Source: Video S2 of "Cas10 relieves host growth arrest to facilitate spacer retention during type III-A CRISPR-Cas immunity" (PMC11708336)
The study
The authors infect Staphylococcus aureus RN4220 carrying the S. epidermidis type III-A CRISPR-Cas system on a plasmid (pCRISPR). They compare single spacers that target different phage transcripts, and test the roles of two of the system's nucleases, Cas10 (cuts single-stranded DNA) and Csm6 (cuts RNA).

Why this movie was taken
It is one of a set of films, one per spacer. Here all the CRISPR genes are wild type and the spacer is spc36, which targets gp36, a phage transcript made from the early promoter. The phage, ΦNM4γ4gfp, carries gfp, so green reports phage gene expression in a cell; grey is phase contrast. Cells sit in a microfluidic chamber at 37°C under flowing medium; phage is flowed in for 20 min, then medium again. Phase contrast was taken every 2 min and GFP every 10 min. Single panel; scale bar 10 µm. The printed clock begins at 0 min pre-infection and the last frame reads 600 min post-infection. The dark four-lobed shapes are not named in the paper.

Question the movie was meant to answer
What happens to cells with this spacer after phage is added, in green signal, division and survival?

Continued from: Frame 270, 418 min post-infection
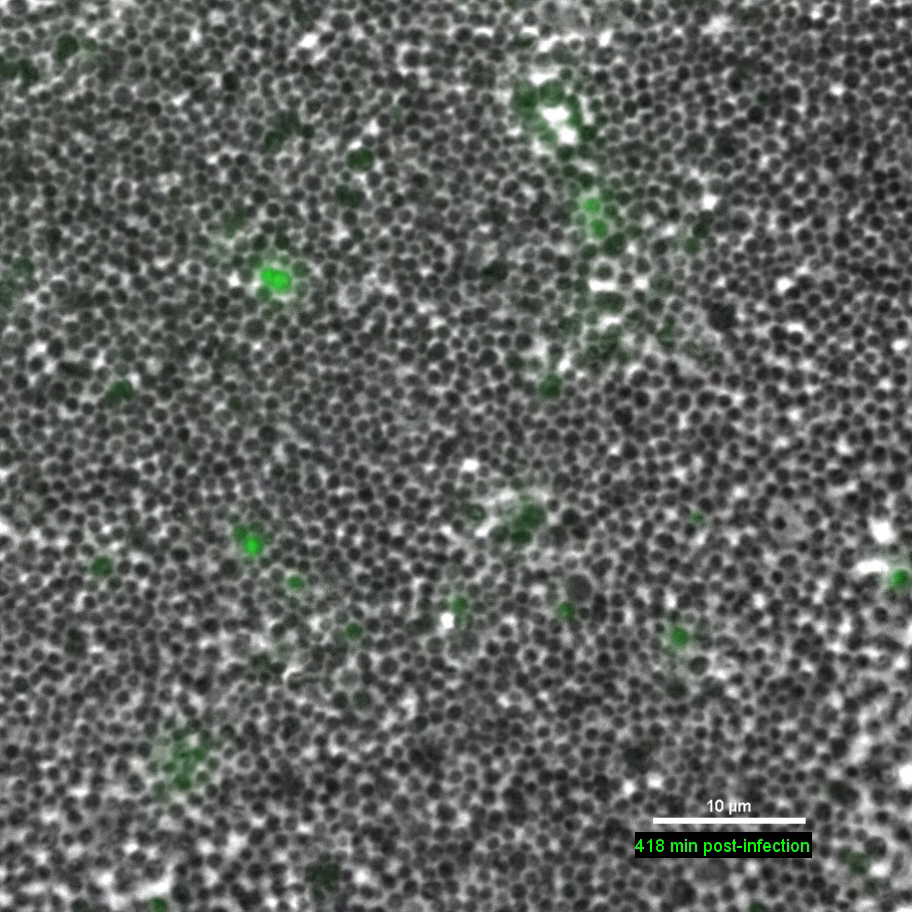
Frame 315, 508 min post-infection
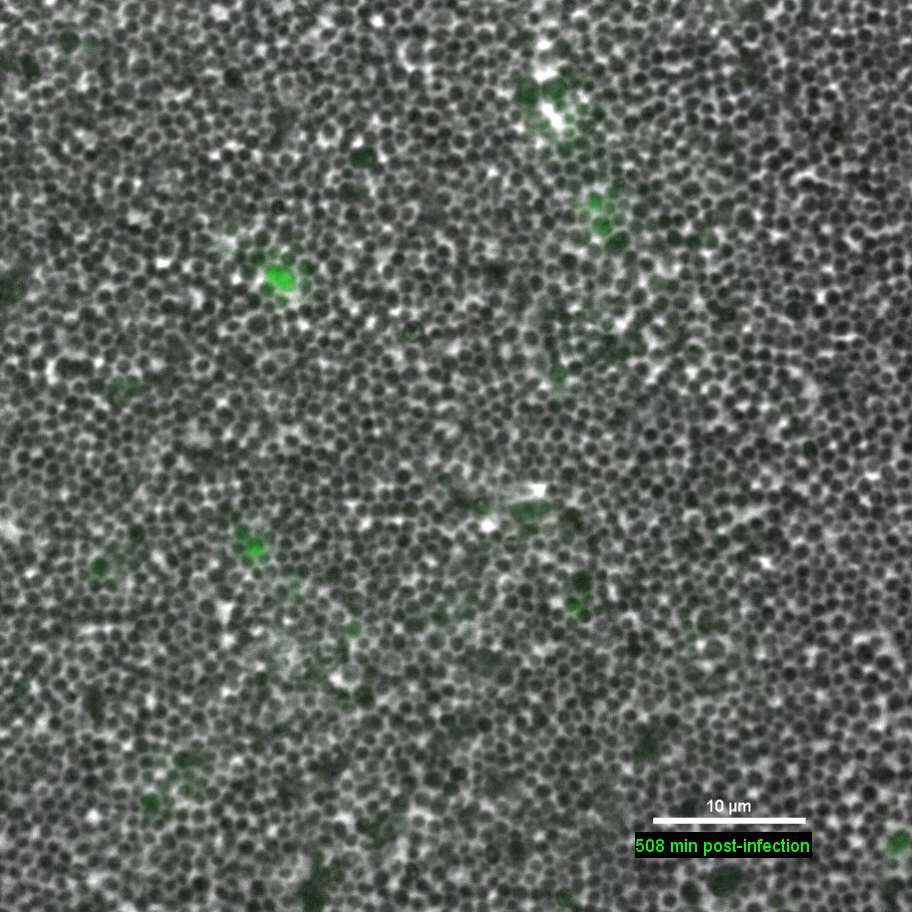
The recovered population has become a nearly gap-free layer, and its visible expansion has slowed. Remaining openings along the right and lower margins mostly fill by about 464 min, then the arrangement changes little. Growth pressure probably closed them; confinement, reduced nutrients or growth out of focus could explain the quieter layer. Individual divisions cannot be followed here.

GFP mostly fades or spreads into haze. A weak, even glow also rises across the whole layer. Companion films whose layers hold almost no labelled cells show the same glow, so it probably comes from the thickening layer rather than from phage expression. The compact labelled cell in the lower right becomes diffuse over several cells by 448 min and faint by 478. Displacement out of focus fits a lingering halo better than rapid leakage, though division or slow damage remains possible. The former swollen cell's lobes also blur, leaving its fate unresolved.

The seam pair stays bright without adding cells. Right of centre, a large, nearly unlabelled cell gains weak GFP by 464 and stays undivided, through late expression or refocusing. No GFP wave or spreading lysis follows, so the layer still shows no sign of phage takeover.

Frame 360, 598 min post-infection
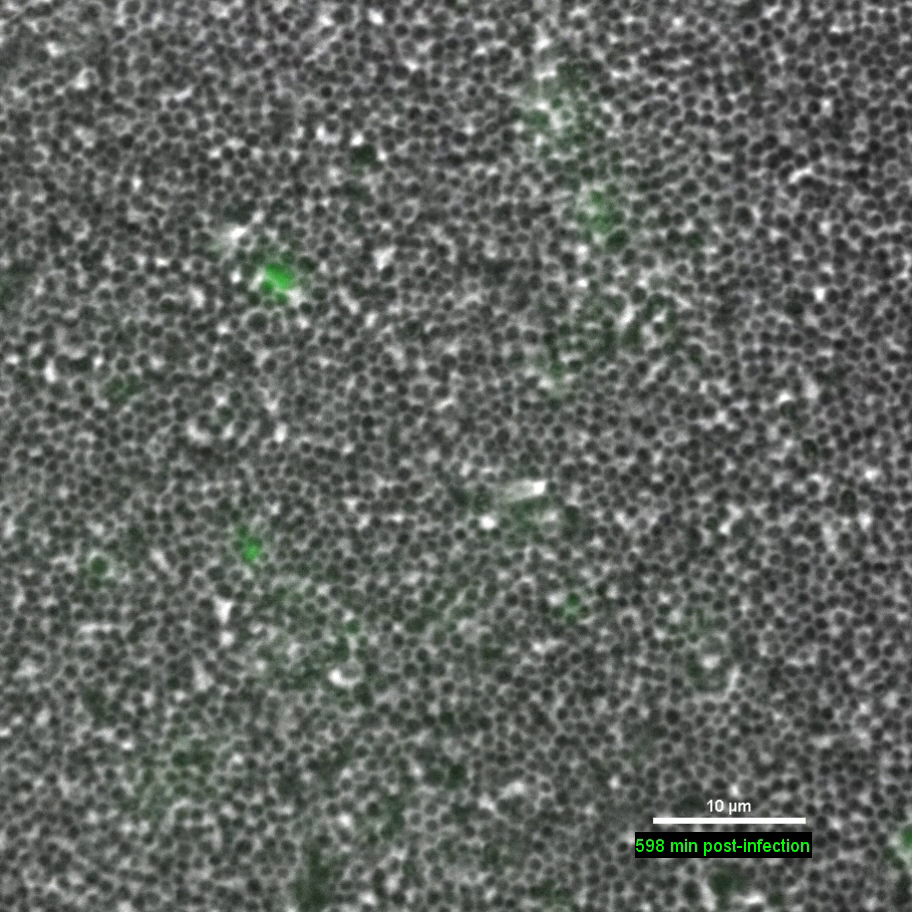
The surviving population holds as a continuous layer almost ten hours after phage addition, and its residual GFP keeps fading. Most cells keep their arrangement, so net spread has nearly stopped. Toward the right margin, though, several large dark cells give way to smaller, more closely packed ones. Slow division in limited space would do this, perhaps with less growth per cycle, but a focal shift is possible.

The seam pair stays brightest without adding cells, though its lobes are less distinct. Because GFP is stable, this need not mean ongoing phage expression. The upper-right labelled pair blurs into haze. The large cell right of centre and its brighter neighbour remain recognisable at 568 min, but only faint GFP is left by 598; leakage, division or loss of focus could explain this.

No GFP wave or spreading lysis appears. Overall, phage genes were expressed widely, then most of the population recovered while a minority stayed arrested or probably died. That fits early-transcript targeting containing the phage, but this film cannot separate the contributions of Cas10, Csm6 and uninfected cells.

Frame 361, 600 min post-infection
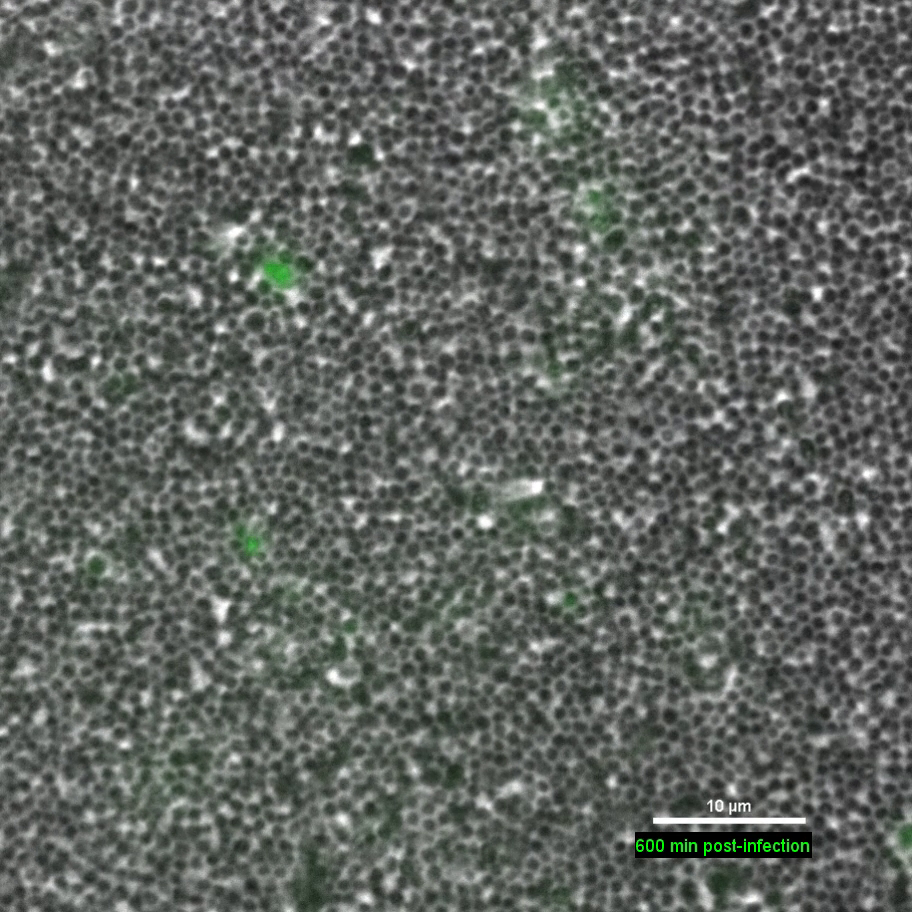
The surviving layer holds steady in this last interval, with no clear division, new infection or lysis. Cells keep their neighbours, as expected over two minutes in a packed layer whose net spread had already nearly stopped.

Refreshed GFP now sits more squarely on cell bodies, a shift of under half a cell diameter, so the small changes in labelled cells are realignment rather than expression or leakage. The seam pair still holds strong GFP but reads as one compact patch even when aligned. Its lobes are probably blurred by tilt or overlying cells, and its earlier division remains unproven. It has kept GFP for hours without founding a growing cluster, so it is probably still arrested, though its viability is unknown. The small labelled cell below and right of centre also retains signal, while its neighbours stay dim.

The film therefore ends with a dense, mostly GFP-dim population and a few persistently labelled cells, with no sign of renewed phage spread.

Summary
In these *S. aureus* cells, a Cas10-Csm complex carrying spc36 recognises the early gp36 transcript. In other work, this recognition turns on DNA cutting by Cas10 and, through cyclic oligoadenylates, RNA cutting by Csm6, which arrests growth until the foreign nucleic acid is cleared (PMC9762709). Before phage, GFP-negative cells divided about every 30–60 min. After phage, faint GFP appeared by 30 min post-infection and was widespread but uneven by 60 min, while several clusters barely added cells. By 150 min many clusters were growing again, and one bright cell had divided into daughters that dimmed. From 208 min, GFP-dim cells dominated the growth, while bright, often swollen cells stayed undivided. Recovering colonies fused by about 266–340 min, helped by crowding and by carried-in cells, and formed a nearly gap-free layer by about 464–508 min. One swollen cell emptied abruptly at 326–330 min, and a few others faded or collapsed slowly. At 600 min the layer was dense and mostly GFP-dim, with no visible wave of phage spread.

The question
The movie answers this partly. The population's fate is clear: GFP rises by 60 min as growth slows, division resumes by 150 min, and a dense, mostly dim layer survives at 600 min. A minority keeps GFP and does not divide (230, 282 and 340 min). Death is sporadic: one cell probably bursts, and lysis never spreads. Individual fates are less clear. GFP loss may reflect dilution, leakage or focus, some growing cells may never have been infected, and crowding hides late divisions and deaths.

The film fits early-transcript targeting that contains phage with a temporary growth cost, but alone it cannot assign roles to the nucleases. Companion films help. With the same spacer and inactive Csm6, nearly all cells glow strongly by 60 min, most become pale ghosts by 150 min, and no population regrows. With the Cas10 DNA-cutting site mutated, GFP stays weak and a full layer grows. Csm6 therefore appears essential for this recovery and Cas10's DNA cutting dispensable, although each film is one field and starting density differs.

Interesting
1. Some infected cells swell for hours without dividing, notably the one below the central cluster, which widens from about 1.1 µm at 80 min to 2.1 µm at 230 min and then changes little. Growth may be uncoupled from septation by phage products or Csm6 activity. The swelling is clear; the cause is a guess. Test: label FtsZ, new cell wall and DNA in wild-type, *csm6*-mutant and *cas10*-mutant strains.

2. The small cluster right of centre does not grow from 208 to 282 min while its GFP fades and several cells turn pale; one had already faded to a ghost by about 180 min, far more slowly than the abrupt loss seen at 326–330 min. Arrest may outlast phage expression, or these cells may be dying. I am confident of the stall, not of viability. Test: add a membrane-integrity dye and a short-lived phage reporter, and isolate cells for regrowth.

3. Neighbouring cells meet different fates, and one early-bright cell recovers. Phage dose, infection timing or CRISPR complex abundance could decide. The variation is clear; the cause is unknown. Test: track lineages at low density with labelled phage DNA and tagged Cas10.

